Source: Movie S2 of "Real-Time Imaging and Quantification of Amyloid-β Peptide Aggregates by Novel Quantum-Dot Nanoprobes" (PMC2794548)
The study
The authors attach amyloid-β peptide (Aβ40) to fluorescent quantum dots (QDAβ) and test whether this probe can be used to follow the assembly of amyloid-β, the main component of Alzheimer's senile plaques, under the microscope.

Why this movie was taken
It is a time-lapse 3D ("4D") recording of a cell-free solution: 100 µM unlabelled Aβ42 peptide containing 0.1% QDAβ(6) (about six Aβ per dot), in PBS at 37°C in a 96-well glass-bottom plate. Green is quantum-dot fluorescence (488 nm excitation), so it reports the labelled probe; unlabelled Aβ42 is not seen directly. Swept-field confocal z-stacks, 60x objective, shown as one panel in an angled bird's-eye view; the white lines appear to outline the imaged volume. The paper gives 138 × 138 × 100 µm for this type of experiment; no scale bar is visible. One stack every 30 min; the caption states 24 h of incubation, played at 4 h/s, but no clock is visible and the file has 37 frames, so the exact period shown is unsure.

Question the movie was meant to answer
Does the distribution of the labelled peptide in the well change over time, and if so when, where and how?

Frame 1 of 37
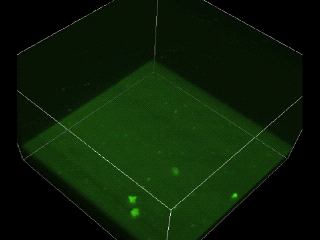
This is a cell-free solution in which Aβ42 can assemble without any cellular help. Aβ42 is a sticky, partly hydrophobic peptide. From other work, monomers in warm buffer slowly form nuclei, which elongate into β-sheet fibrils by adding monomers at their ends; fibril surfaces catalyse further nuclei, so a lag gives way to rapid growth until free peptide runs low. At 100 µM and 37°C, this should be strongly favoured. The QDAβ probe carries about six Aβ40 peptides per dot, and how it joins Aβ42 is less certain: in other work free Aβ40 and Aβ42 nucleate together but elongate into separate fibrils (PMC5707514), though electron microscopy has found quantum-dot probes within Aβ aggregates (PMC6384891). The probe may therefore enter at nucleation or stick to fibril surfaces. Local brightening would report probe gathering into aggregates, not the amount of Aβ42 itself. The experiment asks when and where that happens.

At the start, most visible probe is still unclustered: a smooth, dim haze lies as a sheet along one face of the volume, presumably the glass floor, with only faint specks above it. The sheet may be probe adsorbed to or settled on glass, or solution sampled most brightly there; one frame cannot separate these. A few compact clumps, some micrometres across if the paper's volume applies, already lie at or near this layer. They are probably pre-formed aggregates or clustered dots, and could act as seeds. No extended network is visible.

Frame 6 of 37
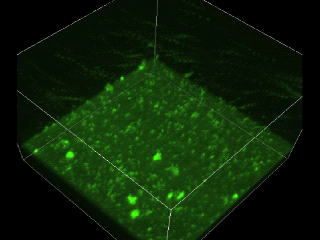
Aβ aggregates have become visible throughout the sampled layer: the probe, smooth at first, is now gathering into many small clusters, about 2.5 h on if each frame is one stack. Faint puncta are widespread by frame 3, then multiply and brighten, and by frame 6 many have become short, irregular clusters. Each punctum is far larger than a nucleus or a single fibril, so this marks the stage at which assemblies become big enough, and collect enough QDAβ, to be seen. Nucleation, elongation and surface-catalysed growth could still be feeding them. Fibrils may also have formed earlier and now be clumping: in other work the lag is already only about 33 min at 4 µM Aβ42 (PMC4498454), although preparation and surfaces change this.

The puncta spread across the whole floor rather than radiating from the large clumps, so those clumps are not the main seeds. Several new clumps arrive nearly full-sized by frame 2, and a few more by frames 3 and 4, and then stay put, which suggests they settled and stuck to the glass. The puncta could form on the glass or rain down; the faint streaks increasing above it suggest aggregates in solution too, probably drawn out by drift during the stack.

Haze remains between clusters, so probe is probably still available for recruitment.

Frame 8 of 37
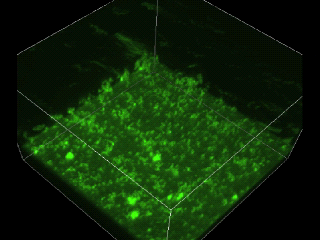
Aβ aggregation has moved from scattered clusters to a joined, rising deposit, about an hour later if each frame is one stack. Neighbouring clusters now link into ragged, branched chains, arcs and tufts, and the deposit stands up from the floor along its far edges, where it was nearly flat before.

Some of this material probably settles from solution. A hook-shaped aggregate is absent at frame 6, appears almost complete at frame 7 and then holds its place. Meanwhile, the many fine streaks above give way to fewer, broader ones over a darker background, as expected if suspended aggregates stick together into flocs and sink. Growth on the deposit by Aβ42 addition, with QDAβ joining in, could contribute too; probe fluorescence cannot separate the two.

The old compact clumps barely enlarge, which again argues against them as main growth centres. Haze persists between the aggregates, so some probe remains unclustered or adsorbed to the glass.

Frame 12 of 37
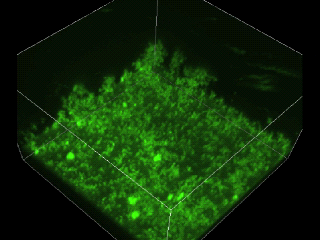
The Aβ deposit is now building upward, turning from a patchy carpet into a porous, uneven layer with mounds, over about 2 h if each frame is one stack. Much of this growth looks like the capture of ready-made aggregates. A tall tuft appears at the far corner by frame 10. Between frames 11 and 12 a broad mound appears along one far edge and a second tuft beside the far corner, while neighbouring tufts and the hook keep their places and nearly their shapes. A small aggregate holds almost still above the site of the mound from frames 9 to 11, although a dark gap separates it from the deposit in this view. It is probably tethered by thin or poorly labelled material, and the mound then fills in around that place. Slow monomer addition alone would be expected to enlarge these structures gradually, so suspended flocs probably land and stick to aggregates already there. Fibril growth may then strengthen the contacts, but that is not resolved.

The mounds stand out at the far edges because they are seen there in profile; this need not mean edges are favoured. Drifting streaks persist above, so flocs remain in suspension. Haze thins in the open gaps on one side, as expected if probe is being recruited, while on the other side it persists or is hidden by new deposit.

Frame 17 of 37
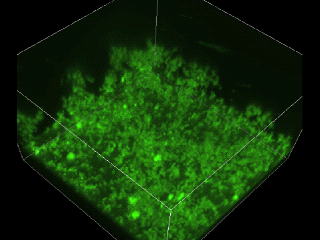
The Aβ deposit keeps thickening by capturing ready-made flocs, and its low places are now catching up with its peaks. Over about 2.5 h, if each frame is one stack, new masses appear abruptly: tufts at both side corners by frame 14, a tower on one far side from frame 16, and a broad block beside the far corner at frame 17. The far-corner peak widens but hardly rises, as neighbouring gaps fill.

The open floor on one side also fills between frames 14 and 17, more diffusely. Small settling aggregates or local growth by Aβ42 addition could both do this.

Once attached, the tufts and the hook mostly keep their shape and place, and some pieces overhang open gaps. The deposit therefore bears its own weight without visibly slumping, probably because contacts between fibrillar aggregates are firm. Drifting streaks become sparser after frame 13, suggesting that the suspended supply is running down, though one at frame 17 shows it is not exhausted.

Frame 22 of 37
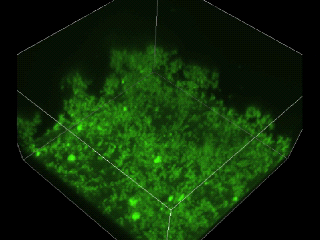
Aβ assembly has reached a near-plateau: the deposit is now a stable, porous bed with no major additions over about 2.5 h, if each frame is one stack. The towers, gaps and overhangs keep their arrangement, and small changes in peak height come and go, so neither renewed growth nor clear compaction is shown. Drifting streaks have almost vanished, leaving only faint specks, which supports the earlier view that floc capture built the mounds and ends as the suspended supply runs out. Free Aβ42 is probably depleted too, but unlabelled peptide is invisible and monomers could still exchange at fibril ends.

The taller far side and parts of the interior dim gradually, while compact clumps near the floor stay bright. Because the structure persists, this need not mean disassembly; scattering through the thickened deposit, quantum-dot quenching or bleaching, or some probe loss could explain it.

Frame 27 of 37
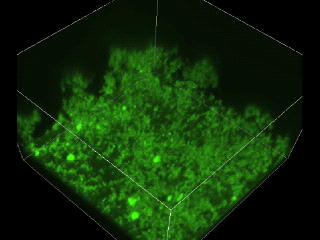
The Aβ deposit stays close to its plateau but can still capture material. Over about 2.5 h, if each frame is one stack, the main visible addition is a rounded, diffuse mass that caps the tuft beside the far corner. It appears between frames 24 and 25 and then holds its place, as expected if a late floc lands and sticks. Another floc lies against the flank of the tower on the opposite far side at frame 24 and is gone at frame 25. So a few flocs were still in suspension, and not every contact lasts; this one may only have been passing, or may have touched without bonding firmly.

The dimmed interior brightens again at frames 25 and 26, and so does much of the bed, without changing its fine pattern. The earlier dimming there was therefore at least partly a reversible change in how much light was collected, not a loss of probe, and the recovery need not mean new deposit.

Elsewhere, the curled clusters and open gaps on the near floor keep their shapes without clear thickening. Any continuing Aβ42 addition there is thus too slow to see, or recruits little probe. The older towers neither collapse nor break up, so the network remains mechanically stable, probably held by firm contacts between fibrillar aggregates.

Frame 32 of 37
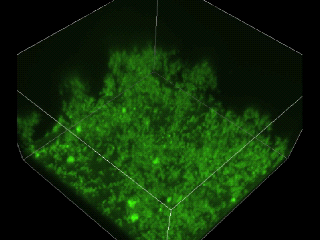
The Aβ deposit remains at its plateau: over about 2.5 h, if each frame is one stack, no new mass clearly lands, and the towers, the late cap and the curled clusters on the near floor keep their forms. The supply of suspended flocs is therefore probably almost spent, and any remaining exchange of Aβ42 at fibril ends leaves the network's shape unchanged.

The compact clumps near the floor, which stayed bright earlier, dim and look smaller, mostly from frame 30, and one beside the near corner nearly vanishes at frame 32. The deposit on the same side dims with them by roughly 15%, while the opposite side keeps its brightness, and the fine clusters keep their pattern. Dissolution is therefore unlikely. Uneven light delivery or collection fits better, perhaps with quenching of the dots. Sinking out of focus is a poor explanation by itself, because the bed sat about as low at frame 25, when the clumps were bright.

The tower on one far side sinks very slightly more than the floor beneath it and becomes hazier at its top, so slow local settling or some probe loss there cannot be excluded.

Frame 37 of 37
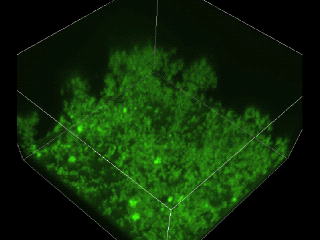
The Aβ deposit ends the recording at its plateau: over the last 2.5 h, if each frame is one stack, no new mass clearly lands, and the towers, overhangs and curled clusters keep their forms. The far-side tower stops sinking relative to the floor, so the slight loss noted at frame 32 did not become a collapse. The compact clumps and the deposit around them brighten together at frames 34 and 35 and dim again by frame 37, with the same shapes throughout. Dissolved material would not come back in place, so these changes report how much light was collected from the dots, not peptide leaving. The small shifts of the whole bed do not account for them, because it is at its lowest at frame 35, when the clumps are bright.

The movie's answer is therefore that the probe redistributes strongly: from haze to scattered clusters within the first few hours, then into a thick, porous bed on the floor, built largely by captured flocs, with little change after about frame 22. Stopping probably reflects exhausted flocs and depleted free Aβ42. Monomer exchange or fibril maturation could continue unseen, because the probe reports neither unlabelled peptide nor β-sheet structure.

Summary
Aβ42 assembles here without cells. From other work, monomers nucleate, fibrils elongate at their ends, and fibril surfaces catalyse new nuclei; QDAβ gathers in the resulting aggregates and marks them, although its Aβ40 may enter at nucleation or bind fibril surfaces instead of extending Aβ42 fibrils (PMC5707514). Times assume one stack per frame, starting at zero; if the 37 frames instead span the stated 24 h, every time is a third longer.

At first the probe is mostly a smooth haze at the presumed glass floor, with a few compact clumps. Puncta are widespread by about 1 h (frame 3) and become scattered clusters by 2.5 h (frame 6), through nucleated growth, clumping of fibrils already formed, or both. By 3.5 h (frame 8) clusters link into branched chains while larger flocs drift above. From about 4.5 to 8 h (frames 10–17), mounds and towers appear abruptly, so the deposit probably grows largely by capturing flocs, with local Aβ42 addition possible. Drifting streaks then fade, and the porous bed nears a plateau by 10.5 h (frame 22). Near 12 h one floc touches a tower for a single frame (24) and one late mass joins for good (frame 25). The network then keeps its form to the end, at 18 h, probably because flocs and free peptide have run low.

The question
Yes: the labelled peptide redistributes strongly. Frames 1 to 8 show the change from haze to clusters across the whole floor, frames 8 to 17 show the deposit thickening upward, and frames 22 to 37 show little further change apart from the late addition. The paper's other recording (Movie S1) shows what appears to be the same volume from a second angle, with the same clumps, towers and order of arrival. When and where are therefore answered clearly within this volume, although absolute times depend on the uncertain frame interval.

How is answered only partly. Sudden arrivals, followed by fixed positions, support floc capture, but individual fibrils and monomer addition are not resolved. Unlabelled Aβ42 is invisible, and no probe-only control is shown, so co-assembly is inferred. In the paper's separate one-day samples at 50 µM, aggregates form a tall connected mass alone or with a control antibody, but a thin layer of more scattered clusters with the 6E10 anti-Aβ antibody. This suggests that the network depends on contacts the antibody can block, though each is a single field. The late dimming recovers in place and cannot be read as disassembly.

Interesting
1. Capture of ready-made flocs may set the deposit's shape more than local fibril growth does. I am fairly confident for the towers (frames 10–17) and the late cap (frame 25), less so for the floor. The floc that touches and leaves at frame 24 suggests that sticking is not certain on contact. Imaging every minute, or replacing the overlying solution with buffer at about 3 h, would test this: without flocs, tall mounds should fail to form.

2. The early compact clumps barely grow while puncta arise everywhere, so they appear to be poor seeds. They may be clustered dots or non-fibrillar aggregates with few exposed fibril ends. Confidence is moderate. Correlative electron microscopy, or adding isolated clumps to fresh Aβ42, would test this.

3. The porous bed keeps overhangs and gaps for roughly 10 h (frames 17–37), with only a very slight sinking of one tower, which suggests firm contacts between aggregates. Confidence is high for persistence, low for cause. Gentle flow or microrheology would measure strength; bleaching a patch, with labelled Aβ42 added later, would show whether peptide still exchanges within an unchanged shape.

